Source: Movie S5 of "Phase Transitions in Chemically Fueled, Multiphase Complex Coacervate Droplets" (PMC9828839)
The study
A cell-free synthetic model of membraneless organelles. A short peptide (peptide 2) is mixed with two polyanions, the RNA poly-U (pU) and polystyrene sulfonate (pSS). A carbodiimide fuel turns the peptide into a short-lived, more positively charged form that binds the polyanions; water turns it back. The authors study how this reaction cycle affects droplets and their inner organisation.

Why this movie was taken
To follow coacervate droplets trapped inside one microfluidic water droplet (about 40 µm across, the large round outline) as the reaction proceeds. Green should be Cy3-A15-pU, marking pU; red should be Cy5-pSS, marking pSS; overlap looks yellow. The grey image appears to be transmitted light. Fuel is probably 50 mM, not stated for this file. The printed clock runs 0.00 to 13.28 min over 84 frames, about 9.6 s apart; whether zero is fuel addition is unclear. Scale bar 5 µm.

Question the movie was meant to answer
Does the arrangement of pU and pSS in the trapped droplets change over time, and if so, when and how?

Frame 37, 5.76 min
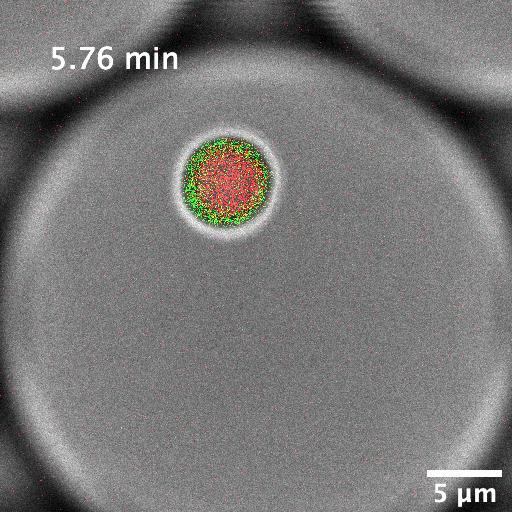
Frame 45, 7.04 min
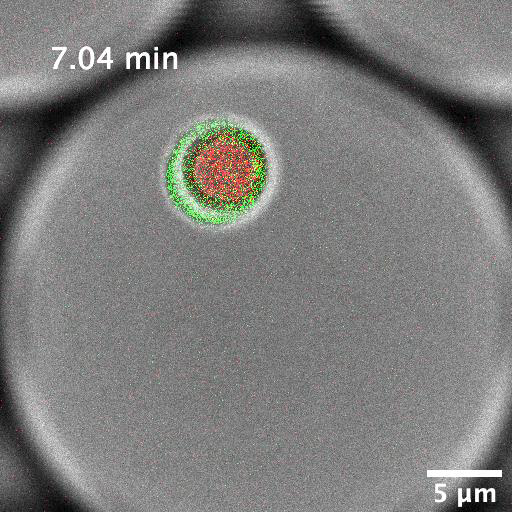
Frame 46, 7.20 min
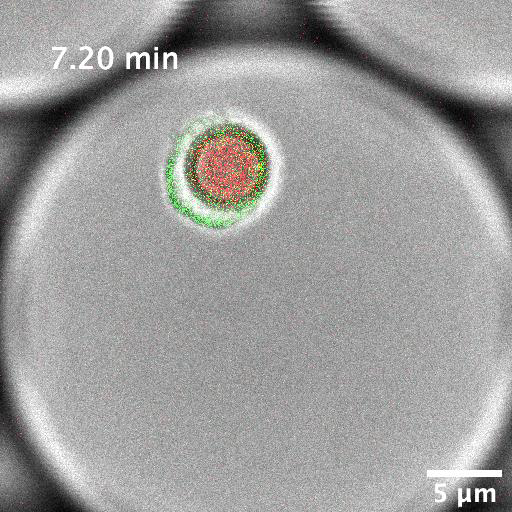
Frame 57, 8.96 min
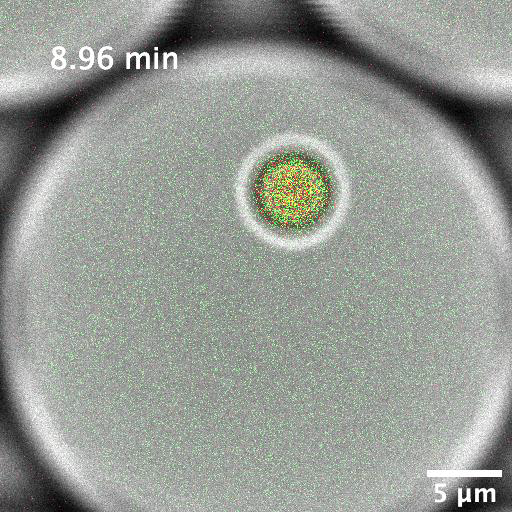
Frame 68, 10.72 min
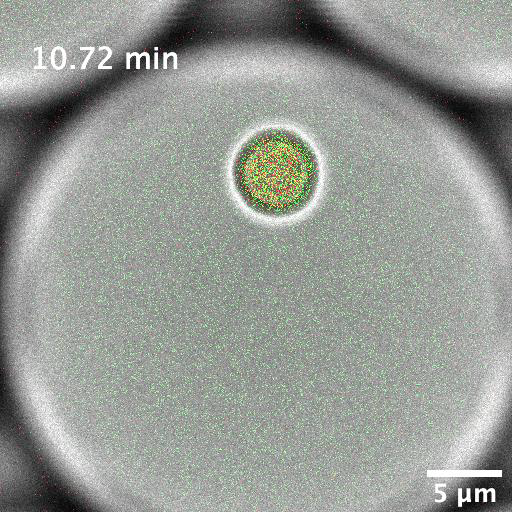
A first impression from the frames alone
The pU phase disintegrates into ragged debris instead of shrinking as a smooth liquid. Frames: the cap is a smooth crescent at 7.04 min, frayed along part of its arc at 7.20 min, a lacy, irregular field of fragments at 7.52 min and a faint plume several micrometres away at 7.84 min. The fragments have transmitted-light texture and are not resolved as round droplets. The pSS core stays round throughout. Established knowledge: a liquid with appreciable surface tension should shrink smoothly or pinch into spheres. Inference: the pU phase may lose nearly all its interfacial tension as activated peptide falls (bulk or spinodal-like breakup), or may have become partly gel-like and crumbled. Selective, fragmenting loss of one subphase is more specific than simple dissolution of a shell.

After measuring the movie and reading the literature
RNA shell swells, tears off and fragments
In the one droplet filmed, the RNA-rich outer layer swells, slides to one side and breaks into irregular scraps lasting under a minute while the inner droplet stays round; the authors already describe this event and cite a movie of it.

What caused the breakup was not tested here. Nothing I could open measures interfacial tension, shell fluidity or activated peptide in this droplet at that moment, and the movie holds one droplet. None of the five other movies opened covers this stage.

What is seen, in 1 of 1 coacervate, is clear. The RNA (pU) shell does not thin evenly. It thins on one side and bulges, forming a smooth crescent by frames 44-45. The crescent then frays and splits. Solidity of the green-positive region falls from 0.96 to 0.68 between frames 45 and 48, and signal reaches about 8 µm from the core centre (rescaled to the bar). A detector for detached green pieces finds none in 26 intact frames and 1, 5, 5, 10 and 9 at frames 46-50, mostly on the left. Transmitted-light texture peaks at 7.1 on that side against 2.5 on the other. The pSS core stays round by eye. Two results limit this. Counting dark patches gave false positives in intact frames, so it was dropped. Display gain changes during the sequence, so amounts of pU cannot be compared. Whether the smallest pieces are truly non-round is unresolved.

The reader's interpretation is partly supported. A weakly cohesive liquid fits best: the paper links bulk shell loss to activated peptide below 2 mM and to rising negative charge, and pU coacervate is far more salt-sensitive than pSS. Early in the cycle a green droplet pair rounds from aspect ratio 2.12 to 1.35 in about 3 s, which argues against a gel at that time. Against this, pU recovery after bleaching is slow and incomplete at 45 s, and breakup at clock 7.0-7.8 min is earlier than the 9 min reported in bulk, although clock zero is uncertain. The core also begins moving faster as the shell deforms, so flow may contribute. Vanishing tension, spinodal breakup and crumbling gel remain untested; sub-second stacks and FRAP just before breakup would be needed.

It is not new. The source paper states that the shell swells, detaches and divides into short-lived fragments rather than dissolving smoothly, and cites a movie of bursting in microfluidics. Fig. 2g and Fig. S8a show it. The group's 2020 paper, the nearest other work opened, reports similar irregular fragments from single-phase pU droplets. What is left is the physical mode of breakup, which this movie cannot decide.

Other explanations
1. Partly gel-like shell that crumbles: about 12%. For: irregular pieces lasting tens of seconds; slow, incomplete pU recovery. Against: early fusion within seconds; the paper calls the shell liquid. Needs FRAP just before breakup: not available.
2. Round droplets that only look ragged through motion, one optical plane or noise: about 13% as the full account. For: 9.6 s sampling, sub-micron pieces, compressed display. Against: 0 detached pieces in 26 intact frames; lace-like cloud in Fig. S8a. Needs sub-second raw stacks: not available.
3. Flow or droplet motion pulling the shell off: contributor, not excluded. Core steps are 0.02-0.33 µm at frames 21-41, 0.15-1.37 µm at frames 42-50 and still 0.17-1.34 µm at frames 51-60. Motion rises as the shell starts to deform and stays high afterwards, so it may be cause, consequence of losing the shell, or carrier flow.

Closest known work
Nearest: PMC9828839 (source, opened): the same event, cited to a movie matching this one, with mechanism. Left over: only frame-by-frame shape numbers for one droplet, which is not a new finding.
PMC7560875 (passages opened): single-phase pU droplets under the same type of fuel cycle lose roundness and break into not perfectly spherical fragments surviving tens of seconds. Differs: no pSS core.
PMC9400878 (passages opened): pU droplets in microfluidic droplets form vacuoles, decay and divide; no shell.
PMC10266063 (passages opened): theory of condensate surface tension near a critical point; no fuelled system.

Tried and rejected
- Dark-patch counting in transmitted light: rejected after the control on intact frames also found patches.
- Total green before and after breakup: rejected, display gain jumps.
- Fragment circularity: rejected, pieces near resolution and compression limits. Core circularity from a check: noisy edge lowers it in intact frames too.
- My earlier wording that the pU phase is "far more fluid" was narrowed: true for the peptide, but pU is only four times faster than pSS.
- A check listed further decoded folders beyond my five openings; not used.

